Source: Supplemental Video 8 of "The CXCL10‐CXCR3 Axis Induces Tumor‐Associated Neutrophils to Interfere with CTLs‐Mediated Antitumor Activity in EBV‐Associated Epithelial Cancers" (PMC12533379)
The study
The authors ask how nasopharyngeal and gastric cancer cells with or without EBV affect human neutrophils, including release of neutrophil extracellular traps (NETs, webs of extracellular DNA and granule proteins), and what this means for T cells.

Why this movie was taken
It is one of eight time-lapse videos of neutrophils freshly isolated from healthy donors' blood, embedded in a Matrigel/PureCol matrix with culture supernatant from EBV-negative (HK1, AGS) or EBV-positive (HK1-EBV, AGS-EBV) cancer cells; the set includes conditions with DNase I, an enzyme that digests DNA. The available text does not say which supernatant, or whether DNase I, was used here; the file order does not settle it. Green is SYTOX Green, a DNA dye excluded by intact cells; it labels extracellular DNA and nuclei of cells with leaky membranes. Grey appears to be transmitted light. Single panel. Z-stacks were taken every 10 min for 4 h (25 frames). No scale bar or clock.

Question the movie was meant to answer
Does SYTOX Green-labelled DNA change over 4 h in this condition, and in what form and where?

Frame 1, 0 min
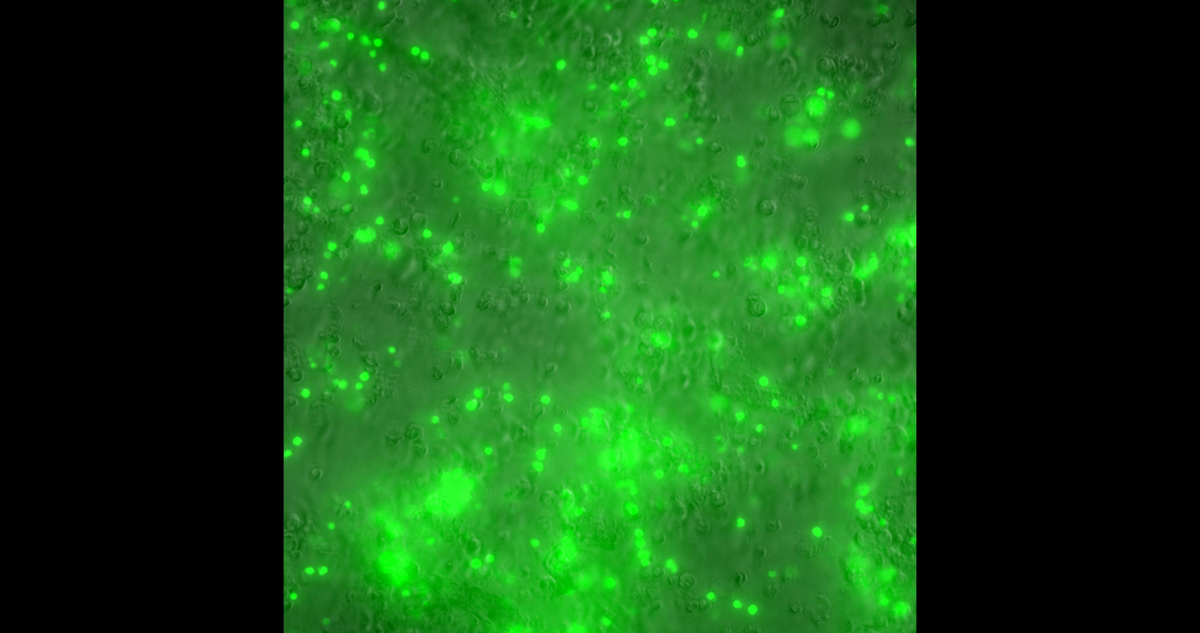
Human neutrophils are short-lived blood cells that carry a lobed nucleus and granules of proteases and myeloperoxidase. When strongly stimulated, they can decondense their chromatin, in many settings helped by neutrophil elastase and the histone-modifying enzyme PAD4, and expel it as NETs, often dying in the process. Here they sit in a collagen-rich matrix with tumour-cell supernatant, so any response is to soluble factors rather than to contact with cancer cells. SYTOX Green reports DNA only once a membrane has leaked or chromatin has left the cell; if DNase I is present, it could remove extracellular DNA without preventing cell death.

The population is already mixed at the start. Many neutrophils still exclude the dye, visible only as unstained round outlines, while numerous others have lost membrane integrity and show compact, nucleus-sized SYTOX spots, singly or in small clusters. Those compact nuclei fit cells damaged during isolation and embedding, or early death, better than spread NETs. A group of smooth, round bodies at upper right, about twice as wide as the compact nuclei, probably holds chromatin that has already expanded. Broader, cloudy patches, largest in the lower part of the field, could be released chromatin, but dead cells at other depths would blur similarly, and I see no clear filaments. NET release would show as spots swelling, losing their edges and spreading into the matrix; simple death would add compact spots.

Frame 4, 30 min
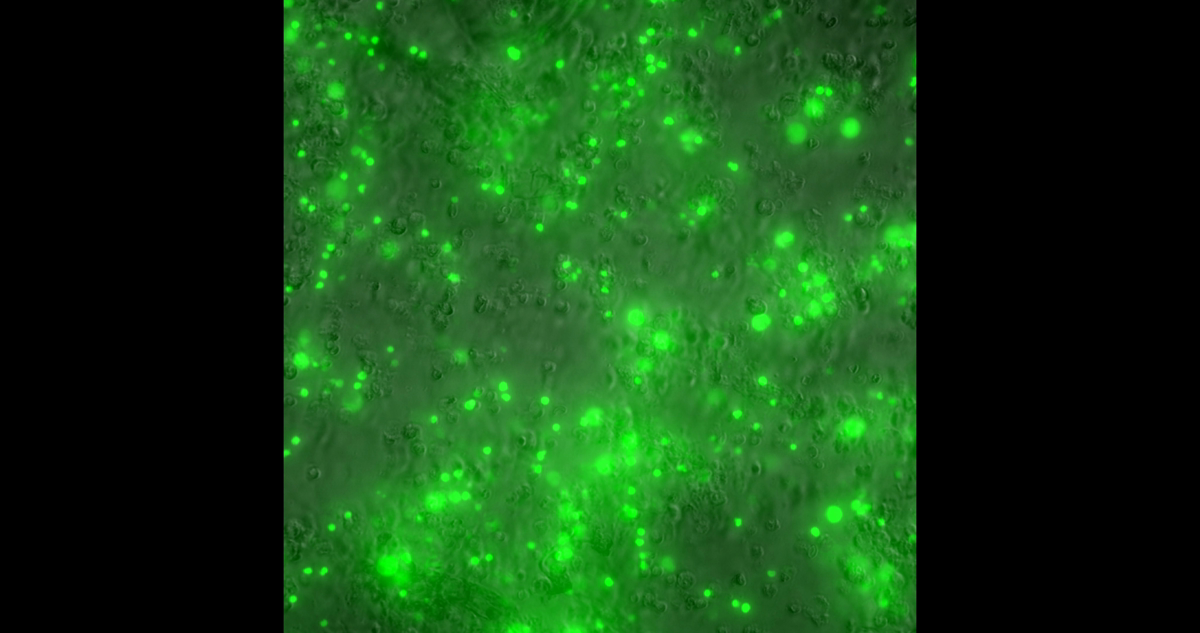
More neutrophils are losing membrane integrity, and their DNA becomes accessible to SYTOX already expanded. A dozen or more smooth bodies, the clearest about twice as wide as the compact nuclei, appear within single 10-min steps, including one beside a large granular cell that still excludes dye at 10 min and stays unstained itself, another near the centre by 30 min, and one at lower right. In NETosis studied elsewhere, chromatin swells evenly inside the cell before the plasma membrane ruptures (PMC6138659), which would explain this abrupt, full-size staining; necrotic swelling could look similar. My earlier expectation that compact spots would swell does not fit these cases: most compact nuclei stay unchanged, as expected of cells already dead.

Some of this expanded DNA is already short-lived. At the left edge one body is bright at 10 min and a fading cloud by 30 min, and another, farther up, is bright only at 20 min, while nearby compact nuclei keep their signal. Meanwhile the diffuse haze thins, and the larger lower-left cloud gives way to a row of discrete nuclei. Loose DNA may be diffusing away or being digested, but bleaching or a focus shift could contribute to the general thinning, so this does not establish DNase activity. No threads spread into the matrix.

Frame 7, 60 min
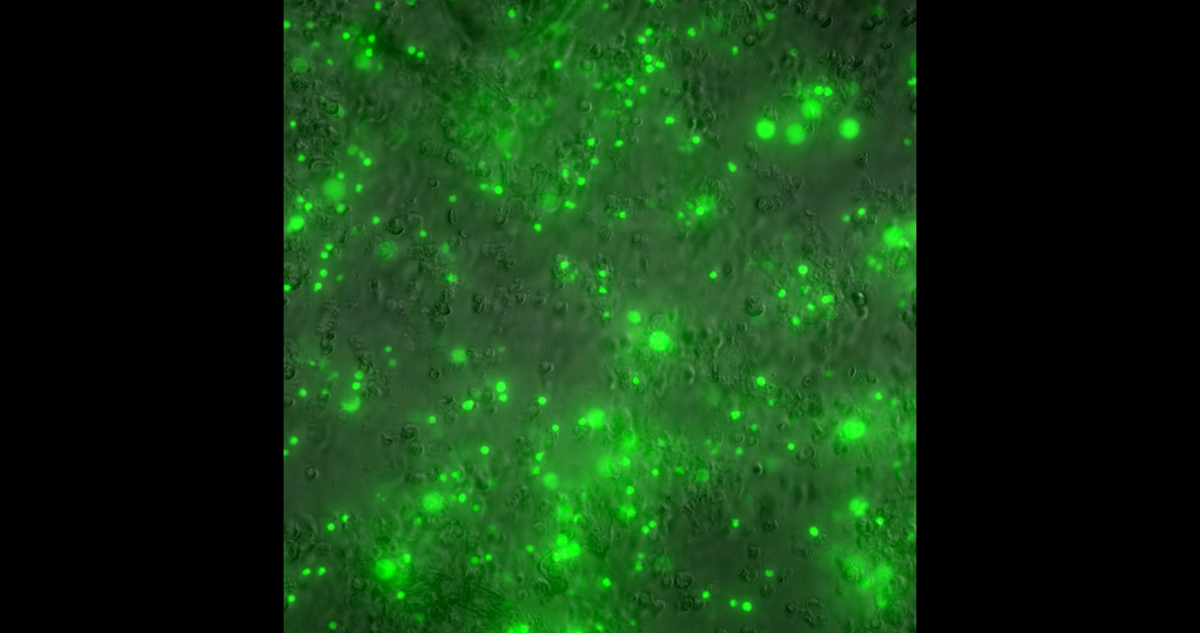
Neutrophils keep releasing or exposing expanded chromatin, but much of it is now being lost within 10–20 min. The swollen body beside the large granular cell dims sharply by 40 min and is almost gone by 60 min, and the bright pair above the nearby cluster fades the same way. A new body near the centre and a cloud beside two compact nuclei at upper right are each seen only at 50 min. Compact nuclei next to them keep their signal, so bleaching or a general focus shift cannot easily explain the loss.

Nucleases, either added DNase I or those carried in the supernatant, probably cut open, decondensed chromatin faster than tightly packed nuclei; dispersal out of the imaged depth remains possible. The granular cell stays unlabelled, giving no sign of uptake. Three swollen bodies at upper right persist, joined by a fourth at 60 min, perhaps because remnant membranes still shield their DNA. No threads accumulate.

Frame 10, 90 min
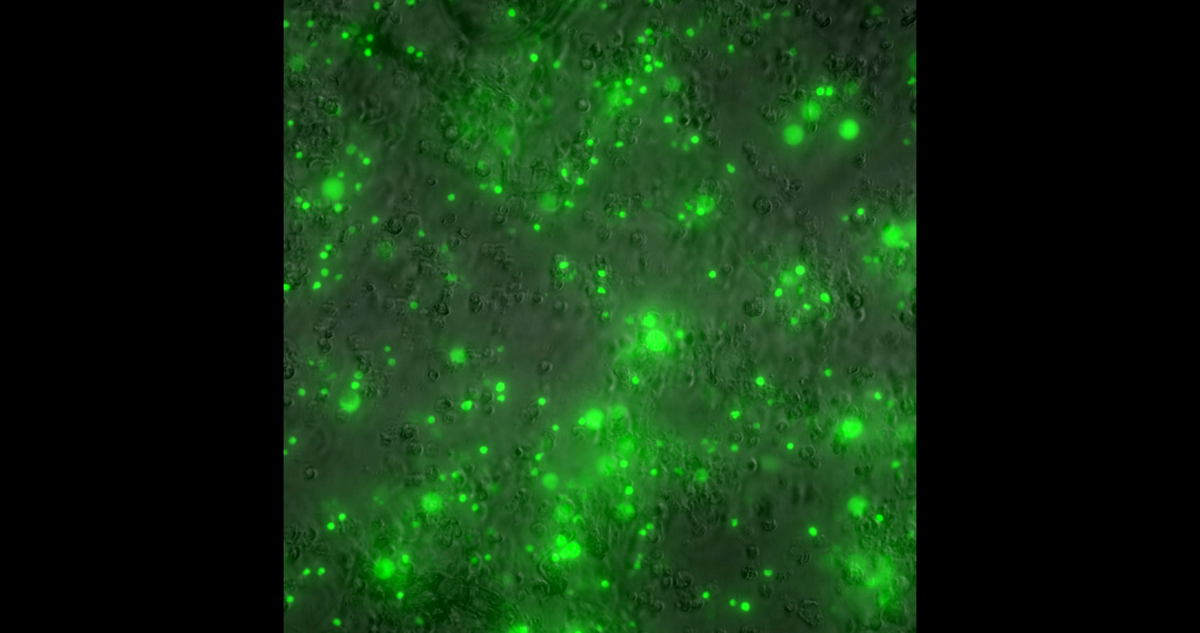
Neutrophils keep exposing expanded chromatin one cell at a time, and most of it is lost almost as quickly, so little accumulates. In the cluster near the still-unlabelled granular cell, a cell becomes SYTOX-positive at 70 min, its DNA swells a little further by 80 min, and by 90 min only a faint cloud remains. This suggests chromatin can go on loosening after the membrane leaks. A new body at upper centre and another above the bright central one, both first seen at 80 min, are already dimmer at 90 min; one at lower left lasts a similarly short time.

One of the four swollen bodies at upper right vanishes between 60 and 70 min, leaving a faint trace, while the other three persist, as do the neighbouring compact nuclei. Such cell-by-cell loss fits a remnant envelope giving way, followed by digestion or dispersal; the movie cannot separate these. Still no threads spread into the matrix.

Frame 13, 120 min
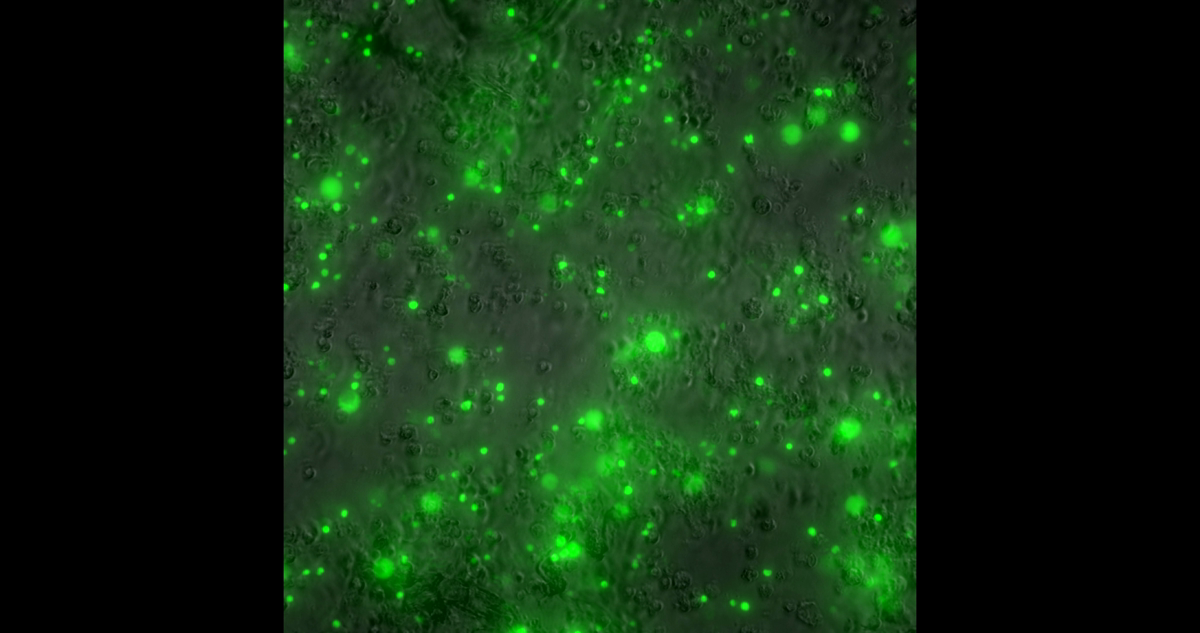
Individual neutrophils keep exposing swollen chromatin, and the loss now follows a clearer sequence: a bright, sharp-edged body appears, then becomes a dim, ragged cloud. Left of upper centre, one cell becomes SYTOX-positive at 100 min, is a faint cloud by 110 min and is almost gone by 120 min. Two neighbours first stain at 110 min and have already faded to clouds by 120 min. A body at lower left is seen only at 100 min. This fits membrane leakage followed by failure of whatever confines the chromatin; the missing DNA is probably digested or dispersed below detection.

Another neutrophil, at mid-left, takes a different course. Its faint nucleus brightens at 100 min and stays compact and bright through 120 min, as expected when a cell becomes permeable without decondensing its chromatin. The large central body and the two brightest upper-right bodies also persist, so swelling alone does not doom DNA to rapid loss. Persistence is not permanent, however: the third upper-right body, stained since the start, loses more than half of its signal between 90 and 120 min and turns ragged, while the two compact nuclei beside it stay bright. Many cells still exclude dye, and no threads accumulate.

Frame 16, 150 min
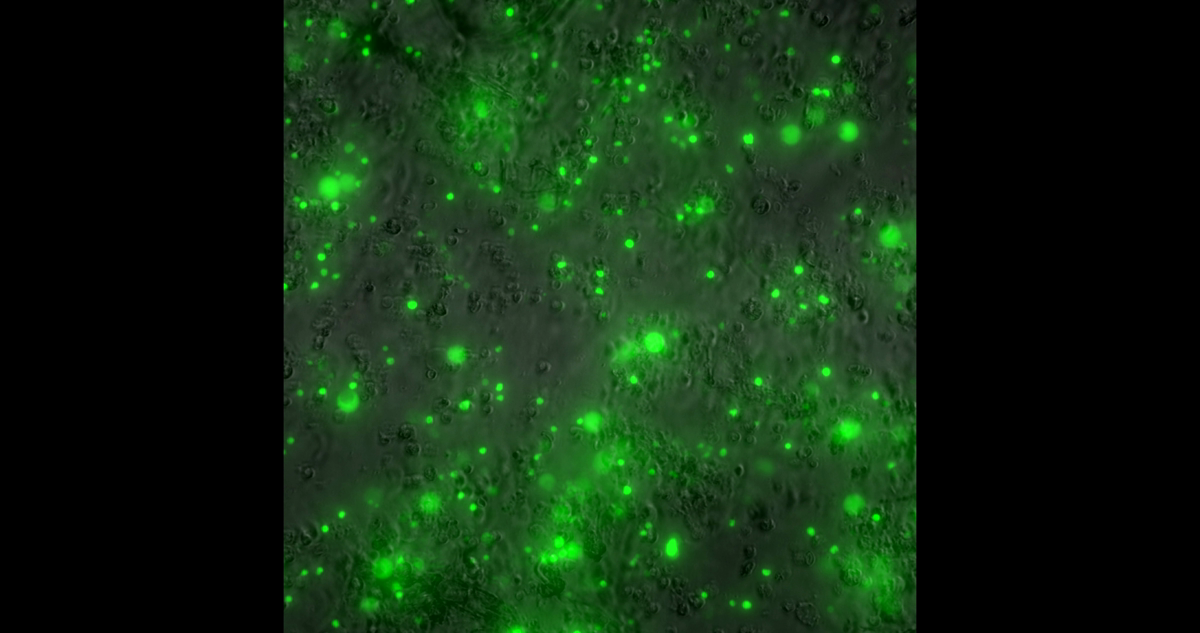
Neutrophils continue along the same two routes, and several new cells now strengthen the case that they are distinct. Two nuclei, one above the large central body and one near the upper-right edge, are small and faint at 130 min, bright by 140 min and unchanged at 150 min. Dye is probably entering through a progressively leakier membrane and binding chromatin that stays condensed.

Other cells expose expanded DNA that soon disappears. A body at lower left is bright at 130 and 140 min but only a faint cloud at 150 min, and those first seen at 140 min near the upper-left corner and right of centre have already dimmed. By contrast, a swollen body appearing beside the large one at left is still present after 10 min.

At 150 min a very bright, elongated body appears below centre where no stained nucleus was visible before. Its shape could be directional chromatin release or two overlapping nuclei; one frame cannot decide. Elsewhere chromatin still forms round bodies or local clouds, not threads.

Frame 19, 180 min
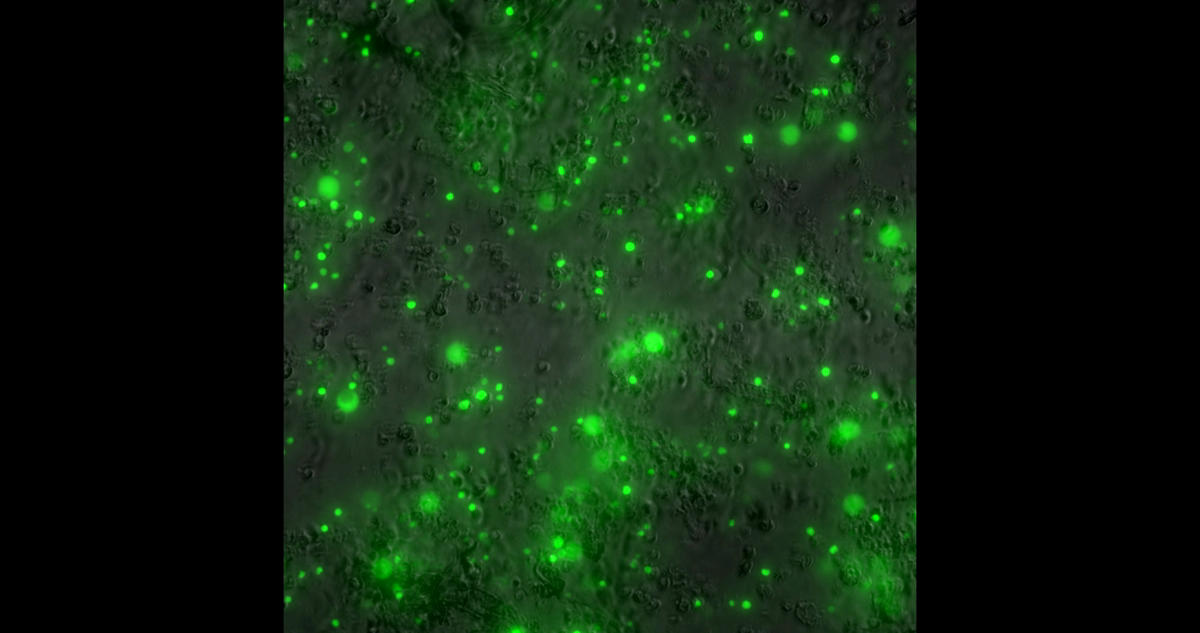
Neutrophils keep losing membrane integrity one by one, and the state of their chromatin still predicts how long most newly exposed DNA lasts. The elongated body below centre settles its ambiguity: all of it dims together by 160 min, keeping its outline, and it is gone by 170 min. Two overlapping condensed nuclei should have persisted, so this was more likely loosened chromatin, lost without streaming into the matrix. The smaller swollen body at left also vanishes by 160 min while its larger neighbour stays, and the cloud left of upper centre fades away by 170 min.

Newly permeable cells with condensed DNA behave differently. A compact nucleus appearing near that left pair at 160 min, and another toward the upper right at 170 min, both remain at 180 min. A brighter, slightly larger body in the mid-left cluster, new at 170 min, has also lasted 10 min so far. The older large bodies persist, perhaps because their DNA is still confined. Fresh swollen bodies have become rare, with only a faint one at upper right, seen clearly at 160 min and gone by 180 min. Losses now outpace gains: the stained area shrinks by about 14% from 150 to 180 min, with no growing NET meshwork. Digestion or dispersal could each explain the losses.

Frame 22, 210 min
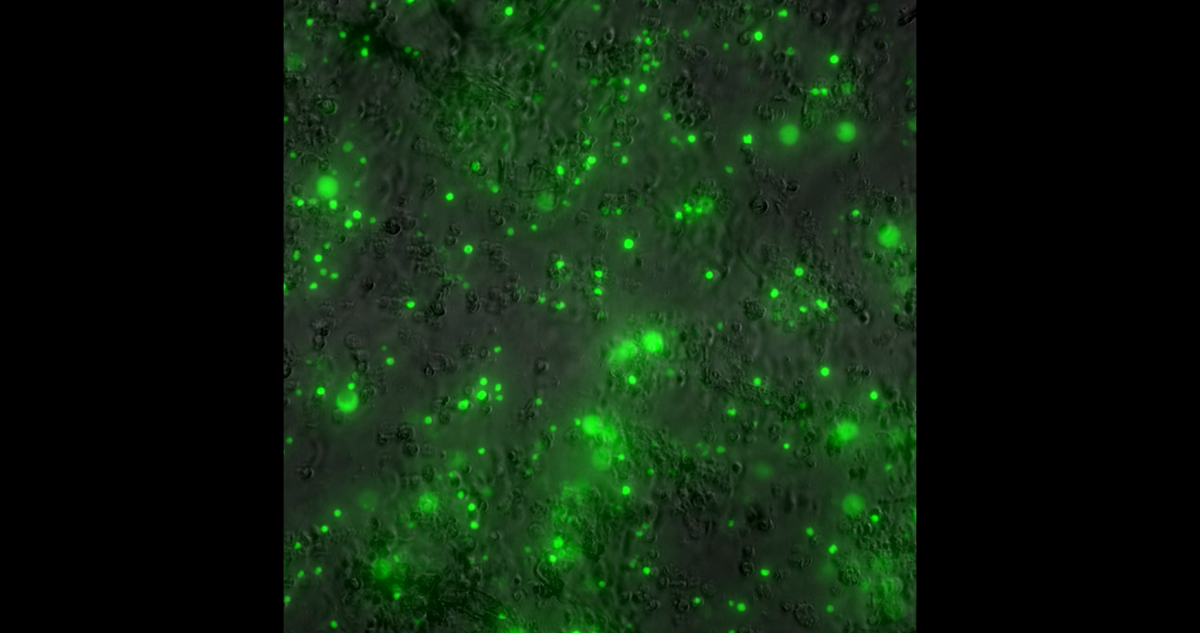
Neutrophils still follow both routes, but one loss shows that swollen chromatin can also be held for hours. The body above the mid-left cluster, visible since about 20-40 min, had slowly brightened and widened by about 50% by 180 min; it then disappears completely within one step, by 190 min, leaving no cloud. Slow swelling followed by sudden failure of whatever held the DNA would fit; movement out of the imaged depth is less likely but possible. A bright body appears at 190 min in the cluster right of centre, is a dimmer cloud by 200 min and has nearly vanished by 210 min, while the compact nuclei around it keep their signal. This selective loss again points to loosened, unconfined DNA being digested or dispersed.

Cells with condensed chromatin become permeable more gradually: a faint nucleus at upper mid-left and another at the top of the mid-left cluster brighten by 200 min and stay bright. The brighter body in that cluster, new at 170 min, has now lasted 40 min, so it probably belongs to this stable class.

A diffuse cloud beside the swollen body below centre builds up by 200 min and is still growing at 210 min, either leaking from that body or coming from a neighbour. It stays local. The other large bodies persist, and no threads accumulate.

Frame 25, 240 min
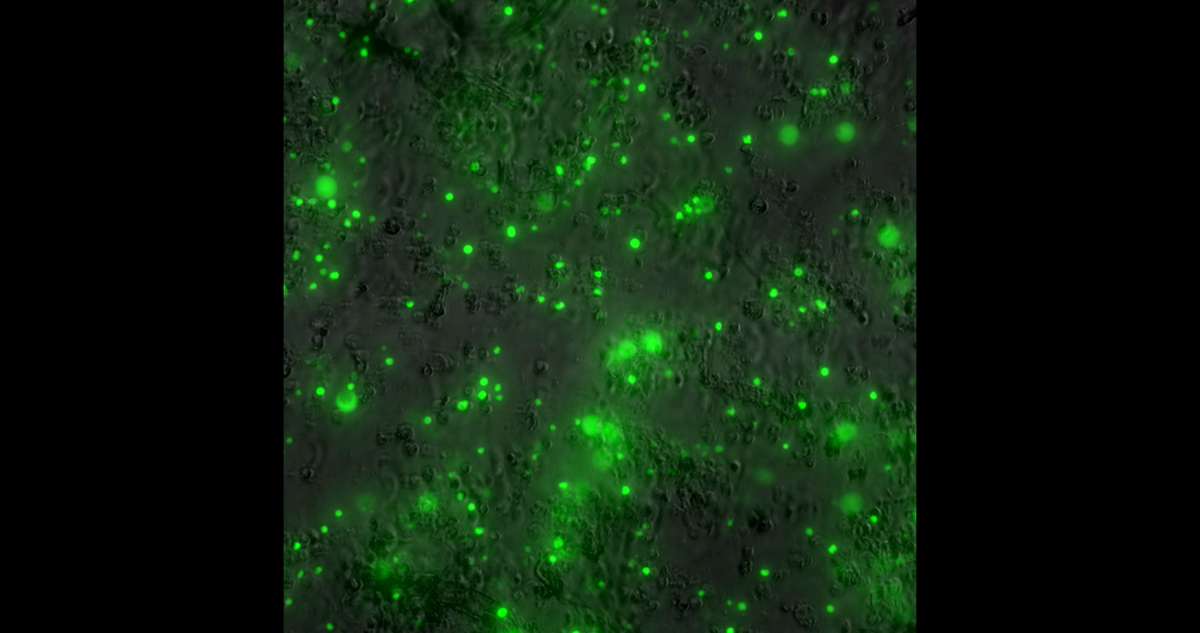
Over the last half hour, neutrophils mostly take the stable route: membranes leak, but chromatin stays condensed. A faint nucleus left of upper centre becomes bright by 220 min and stays bright. A slightly larger body near the bottom edge, left of centre, and a small nucleus below the central clouds also become bright at 220 min and persist. By 230 min three more compact nuclei are bright, one beside a granular cell at upper left and two right of centre, and all remain at 240 min.

I see no new swollen body appear and vanish. The older faint clouds at lower left keep dimming, but the large bodies and the diffuse cloud below centre persist, so loose-looking DNA is not always cleared quickly.

Over 4 h, dye-accessible DNA does not build up. Stained compact nuclei stay about equally numerous as new ones replace those that fade, while diffuse haze and much of the swollen chromatin are lost, so the stained area above the haze ends nearly 30% smaller. No spreading NET meshwork forms. Nuclease digestion fits the selective losses, but dispersal does too, so the movie cannot reveal whether DNase I was present.

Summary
Neutrophils keep SYTOX Green out until their membranes leak or chromatin escapes. At 0 min, many cells already had compact, dye-accessible nuclei, alongside swollen bodies and diffuse haze; many others still excluded dye. The haze thinned steadily, by about 40% at 60 min and about 70% at 240 min.

Cells then lost integrity one by one along two main routes. In one, swollen, probably decondensed chromatin appeared within a 10-min step and usually became a faint cloud or vanished within 10–30 min. These exposures began by 10 min, were most frequent in the first hour, and became rare after 150 min. In the other, compact nuclei became bright, some gradually, and stayed condensed; this route dominated after 150 min. A smaller set of swollen bodies lasted for hours, some brightening slowly.

Total signal fell. New compact nuclei roughly replaced those that faded, but haze and swollen chromatin were lost, and the stained area above the haze shrank by nearly 30%. Nuclease digestion or dispersal could explain this. Bleaching may add to gradual dimming, but not to losses beside stable nuclei, nor while other bodies brighten.

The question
The movie answers this partly. SYTOX-labelled DNA clearly changes: diffuse signal is strong at 0 min, much weaker by 60 min and largely confined to local patches by 240 min. New DNA appears throughout the field as compact nuclei, such as those left of upper centre at 240 min, or as round swollen bodies and local clouds, such as those around and below centre at 180 and 240 min. I see no threads or spreading NET meshwork, although fine or compact NETs could be missed.

Supplemental Video 7 of the same set looks very different: spots swell and brighten, and large bodies accumulate and mostly last for hours. Newly stained bodies keep a median of about 80% of their signal 30 min later there, against about one third here. Loss is therefore not inevitable in this set-up. Its condition is also unnamed, so the movie still cannot show whether swollen bodies are NETs, which supernatant was used, or whether DNase I was present.

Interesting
1. Swollen chromatin usually disappears quickly while neighbouring condensed nuclei remain. Chromatin packing may set how easily nucleases reach DNA. I am fairly confident of the difference, less so of the cause. Test: compare DNase I, nuclease-inhibited and control supernatants, with citrullinated histone H3 and neutrophil elastase staining.

2. Some swollen bodies resist for hours, then fail in different ways. One above the mid-left cluster brightens and widens by about half from 20 to 180 min and is gone at 190 min; a third upper-right body fades gradually, mostly between 80 and 120 min; two others there remain at 240 min. A remnant envelope may confine the DNA until swelling breaks it, as swelling chromatin ruptures membranes in NETosis elsewhere (PMC6138659). The time courses are clear; confinement is a guess. Test: image membrane and lamin labels with SYTOX, then permeabilise the envelope with or without nuclease.

3. At lower left, DNA forms a crescent around a darker interior, visible from about 40 min and brightening to 240 min. Chromatin may be pressed against a vacuole or wrapped around another cell. I am confident of the shape but not its cause. Test: confocal sections with membrane and cytoplasmic labels.

